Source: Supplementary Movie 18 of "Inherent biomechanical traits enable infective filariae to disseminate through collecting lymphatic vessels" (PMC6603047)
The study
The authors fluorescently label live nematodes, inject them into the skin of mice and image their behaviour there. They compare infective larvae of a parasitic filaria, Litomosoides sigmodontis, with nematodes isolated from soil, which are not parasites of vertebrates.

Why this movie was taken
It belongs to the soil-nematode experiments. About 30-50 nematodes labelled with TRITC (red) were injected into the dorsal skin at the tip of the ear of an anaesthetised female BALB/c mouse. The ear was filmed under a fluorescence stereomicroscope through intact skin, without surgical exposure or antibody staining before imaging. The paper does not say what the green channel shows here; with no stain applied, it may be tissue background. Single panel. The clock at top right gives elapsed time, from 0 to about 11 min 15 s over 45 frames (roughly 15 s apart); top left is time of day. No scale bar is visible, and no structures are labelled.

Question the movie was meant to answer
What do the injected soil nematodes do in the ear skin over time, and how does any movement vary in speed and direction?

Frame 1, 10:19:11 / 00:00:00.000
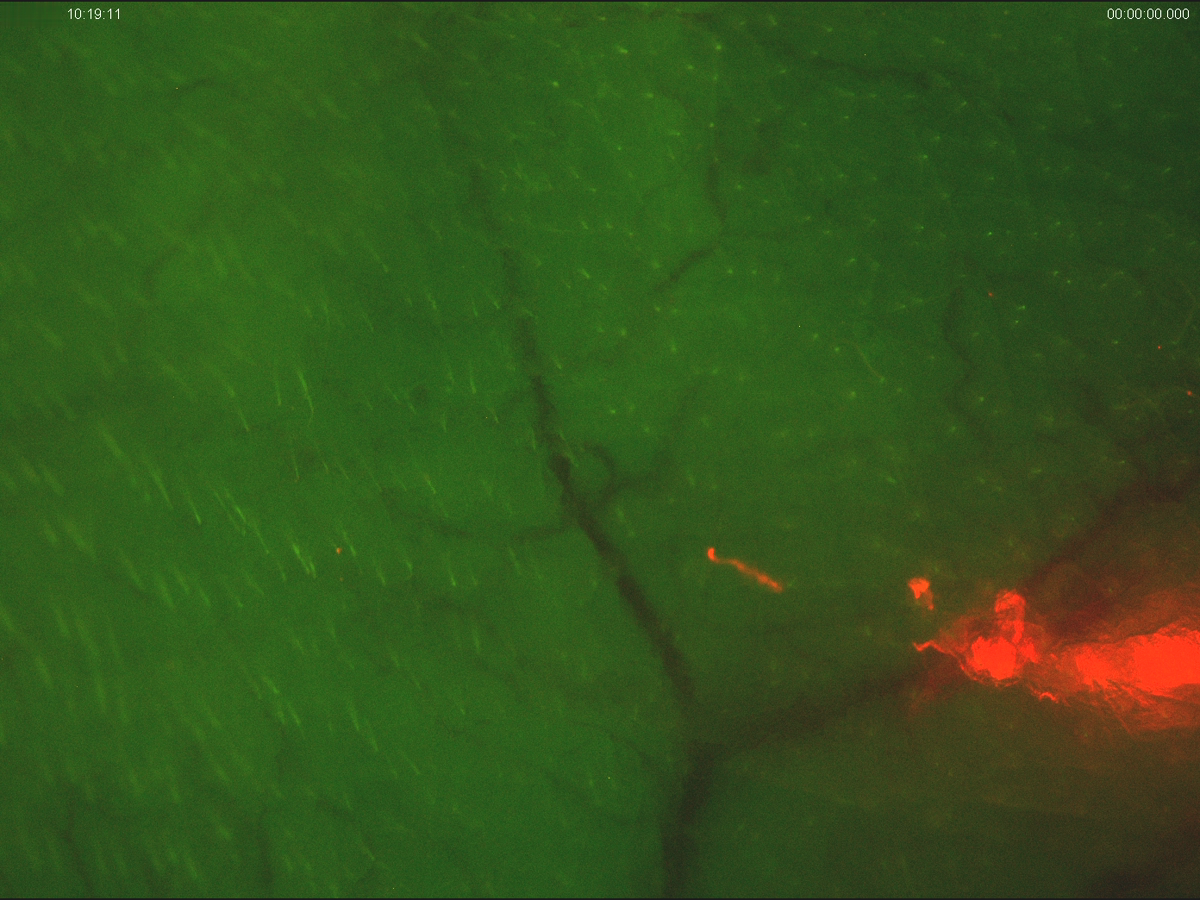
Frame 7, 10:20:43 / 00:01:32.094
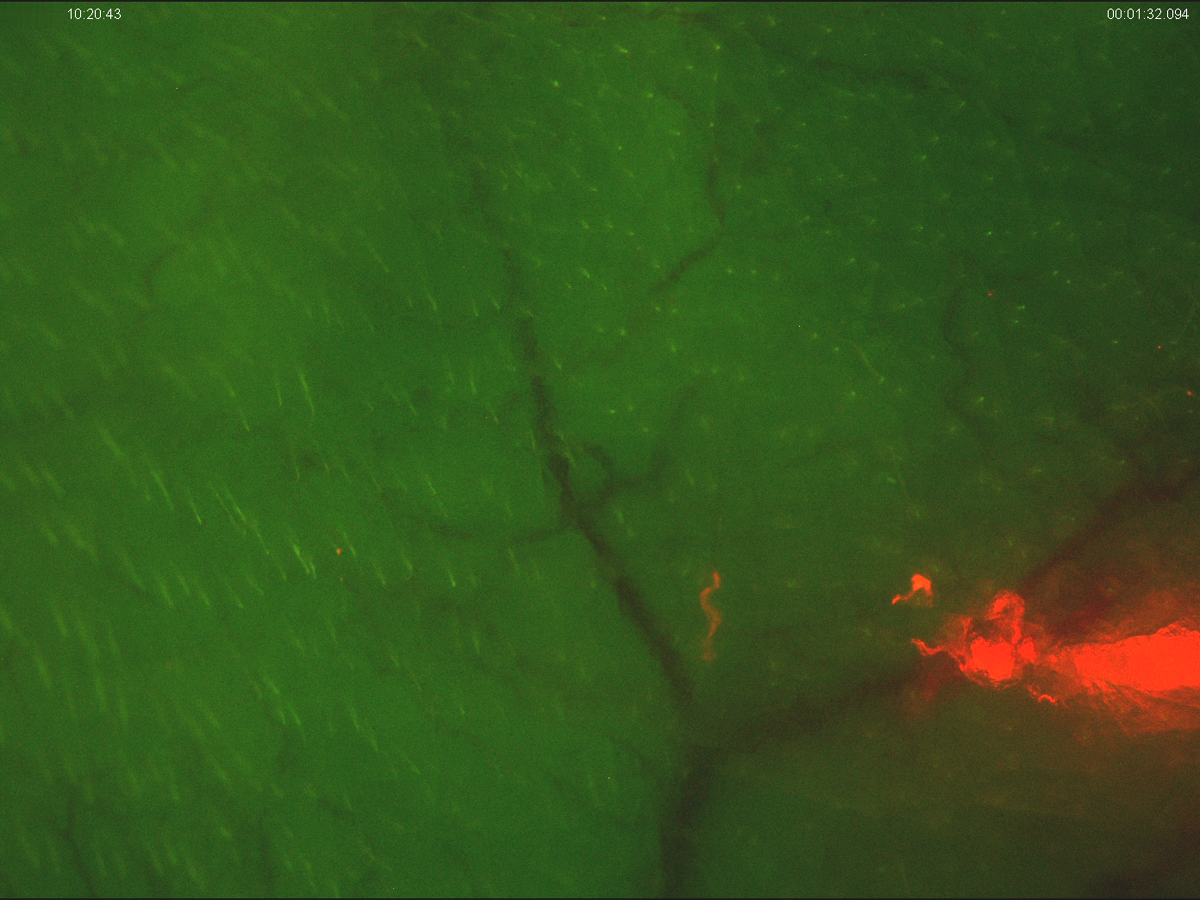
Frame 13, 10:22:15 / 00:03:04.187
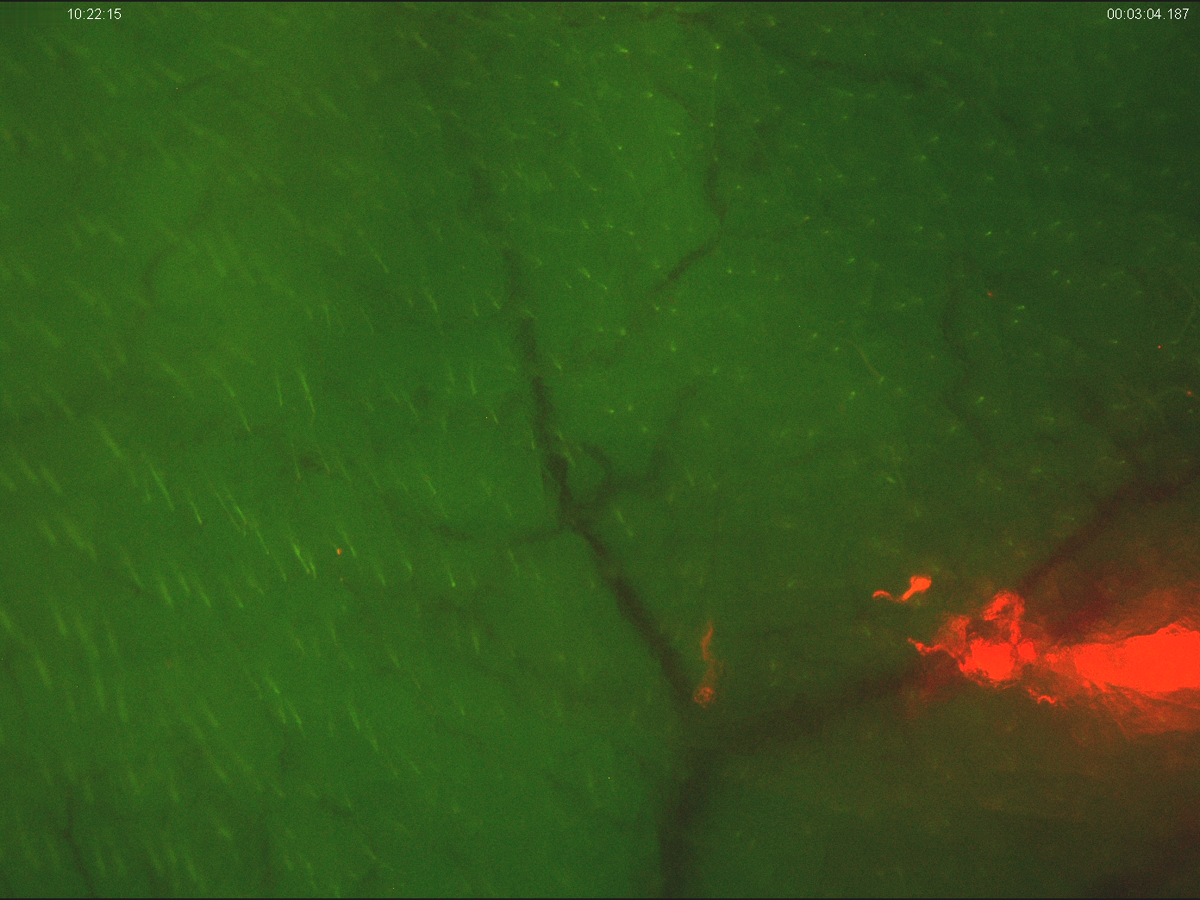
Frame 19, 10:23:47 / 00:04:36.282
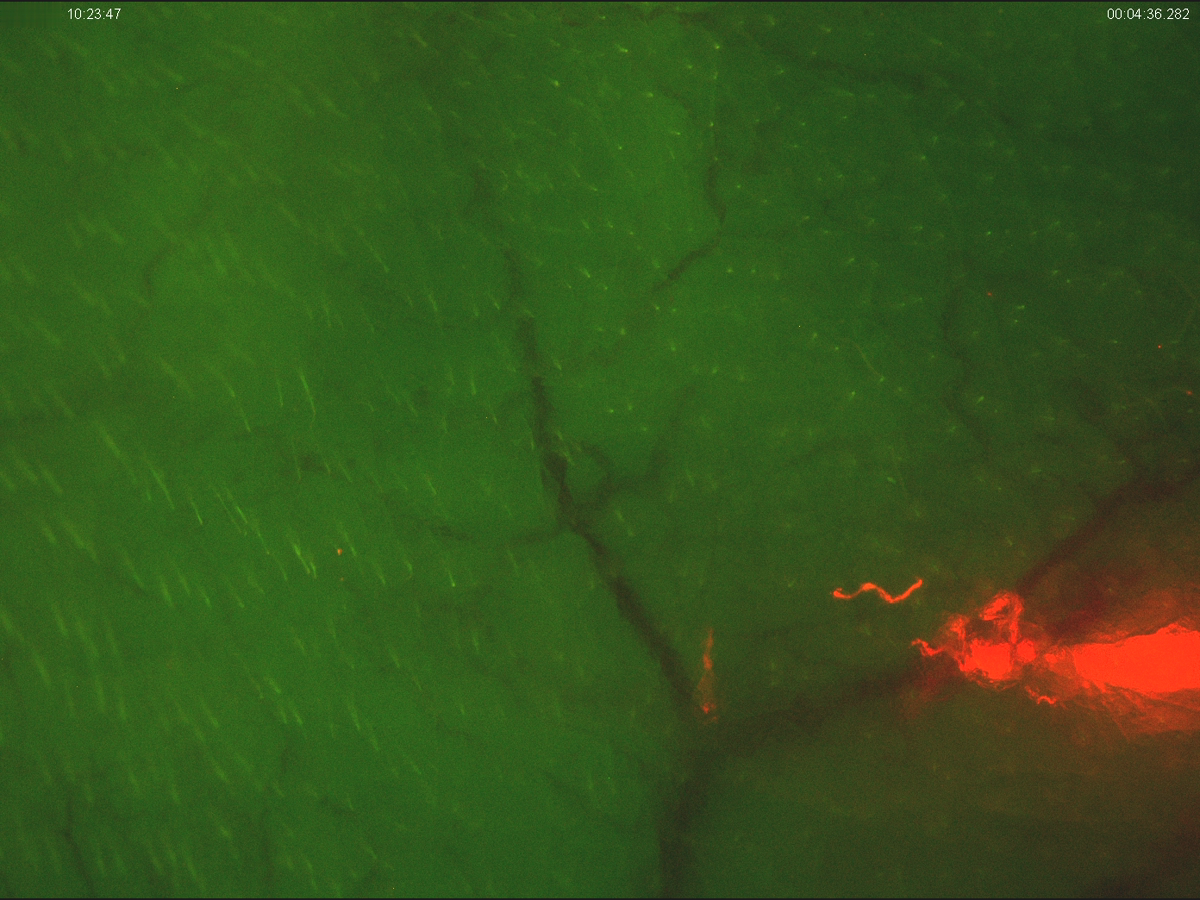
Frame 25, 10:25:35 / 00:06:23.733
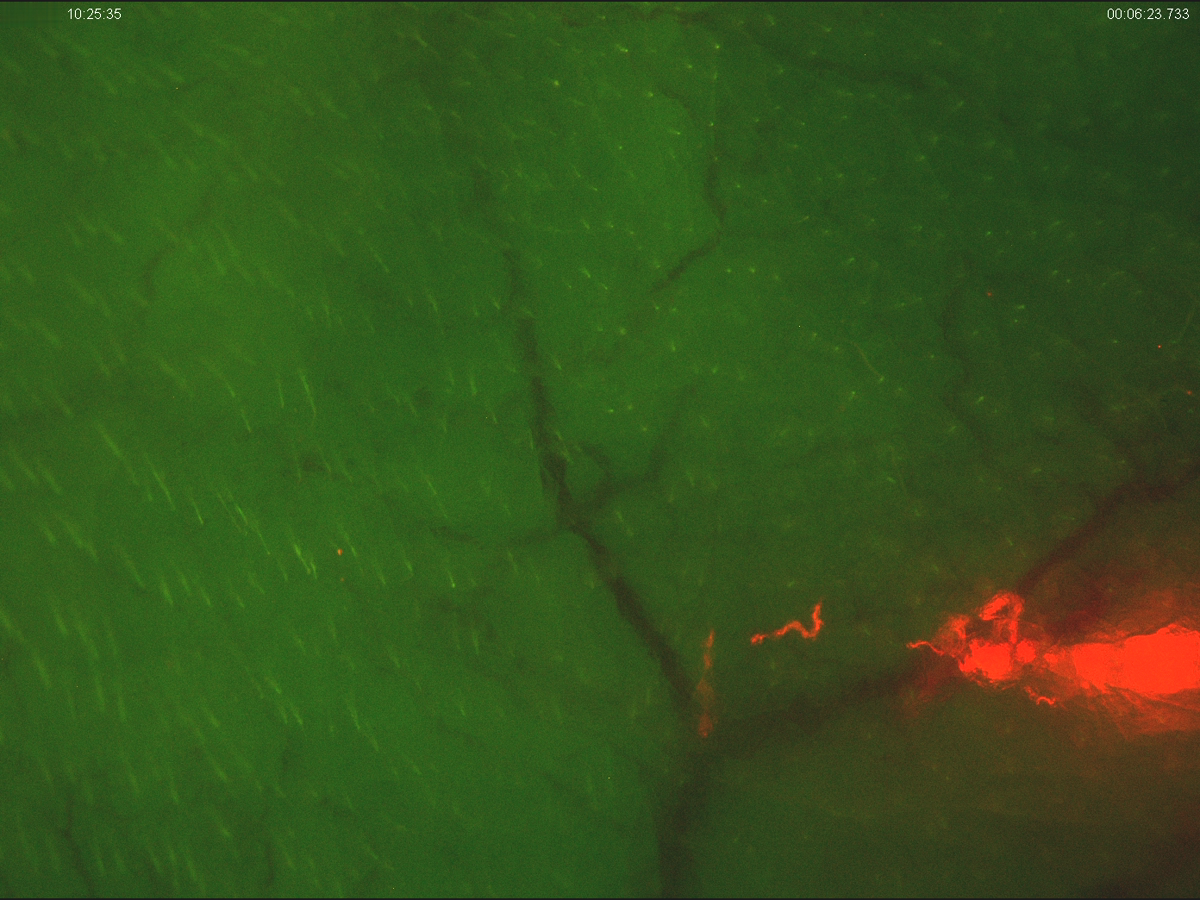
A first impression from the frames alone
Worm pays its body out of an anchored fold and slides through bends that stay nearly fixed in the tissue. Seen: the thin end lengthens away from a compact fold that hardly moves (frames 7-16). The fold then opens into a wave whose trough stays near one tissue site while the body passes through it (frames 15-20), and only later does the rear leave. Established: undulating nematodes follow their own path with little slip when sideways resistance is high. Inference: ear dermis gives a non-parasite enough purchase for path-following, or the worm is in a low-resistance conduit such as a tissue cleft or initial lymphatic. Using a coil as a rear anchor and launch posture is not described in the background.

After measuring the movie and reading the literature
Soil worm threads along its own path in skin
In living mouse ear skin, one soil nematode paid its body out of a loop that stayed put beside the injection site, then slid along a winding track whose bends moved far less than its head, as nematodes do when crawling in firm material.

What is untested comes first. Nothing here measures force on the loop, labels collagen or lymphatics, or samples faster than 15 s, so why the worm holds its track, and whether the loop is an anchor, stay open. The evidence is one event: one worm in one ear.

Seen: near the injection deposit a second worm begins as a compact fold. Over 15 frames (3 min 35 s) the fold stays within about 5 px while a thin end reaches 50 px further into the skin, with one small retraction. The fold opens as a loop in the plane of view at frames 14-16. The body then forms a wave. A trough near x=897 and a crest near x=868 shift 9 px and 3.5 px while the head travels over 60 px. In 10 of 13 frame pairs the body is at least twice as close to its former line as a rigidly carried shape would be; three pairs do not discriminate. The tail holds until frame 20 and then follows; path-following continues to frame 23. Drift is under half a pixel, but a time point is missing between frames 20 and 21.

Against: the trough creeps about 1 px per frame with the head; the null is weak; and worm 1, in the same movie, departs from its path more, up to 20 px. Among the other movies opened, a stationary coil with an extending front appears in 1 of 5, a filaria in collagen gel (Movie 3), and in none of the four soil-nematode movies. In Movie 16 a worm loops and opens again without launching.

The kinematics are known. Nematodes on agar slip very little, and filarial larvae in mouse subcutaneous slices lean on the tissue with S-shaped movements (the nearest paper). The source paper argues worms need solid support, and its Fig. 5a plots this event as a lag to about 210 s and a burst to about 340 s, without posture. Its Supplementary Fig. 5 and Notes were not available.

The authors place most of this worm's route on a probable lymphatic. Later bends flatten and re-form in place, which speaks against a rigid tube but not a soft vessel or cleft. A worm that happened to be curled up would look the same as one using a loop to push off.

Verdict: the movement is real; it is a new setting for known low-slip locomotion. Launch from a loop is a lead, not a finding.

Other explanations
1. A soft conduit (tissue cleft, needle-track edge or pre-collecting lymphatic) sets the path: about 35%, compatible with the main explanation. For: the authors overlap most of this worm's route with a probable lymphatic path. Against: at frames 26-29 the bends flatten and re-form in place, which argues against a rigid sinuous tube only. Untested: no vessel marker.
2. Passive loop: the worm lay curled in or near the needle pocket and simply crawled out: about 60%. For: most injected worms stay in the pocket. Against: nothing decisive.
3. The fold is body pointing in depth: about 10%. For: a dim out-of-focus part at frames 1-11. Against: open loop at frames 14-16, length budget.
4. Tissue or fluid drag, stage drift, repeated frames: <3%. Background still to 0.45 px.

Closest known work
Nearest: PMC1177976 (opened). L. sigmodontis larvae in mouse subcutaneous tissue slices make coordinated S-shaped movements, leaning on surrounding tissue to progress; poor coordination without grip. Same mechanism in vertebrate tissue; differs in being a parasite, in excised tissue, without midline or slip measurement in the passages read.
PMC2430527 (opened): C. elegans on agar moves with very little slip, each segment following the one ahead. Same kinematics, different medium.
PMC6603047 (opened, source): same worm, speeds only, plus the need for solid support.
PMC5030097, PMC6811592 (search results, not opened): coils, and burrowing in gel, in C. elegans.
Left as new: a slip estimate (5-15%) for one soil nematode in living mouse skin, and its exit from a stationary loop. Searches covered open titles and abstracts only.

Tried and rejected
Integrated intensity of the fold as a depth test: rejected, saturated. Automated midlines in the loop (frames 1-15): skeletons cut the loop; centroid and tip used instead. Automated tip in Movie 3 before about file frame 350: unstable; only coil position and appearance used. Movie 14 worm: nearly in place after the first frames, no path test. Movies 15 and 17: blurred worms, no midline; Movie 16: loops and sweeps on the spot; none measured for slip. Micrometres not assigned: no scale bar.

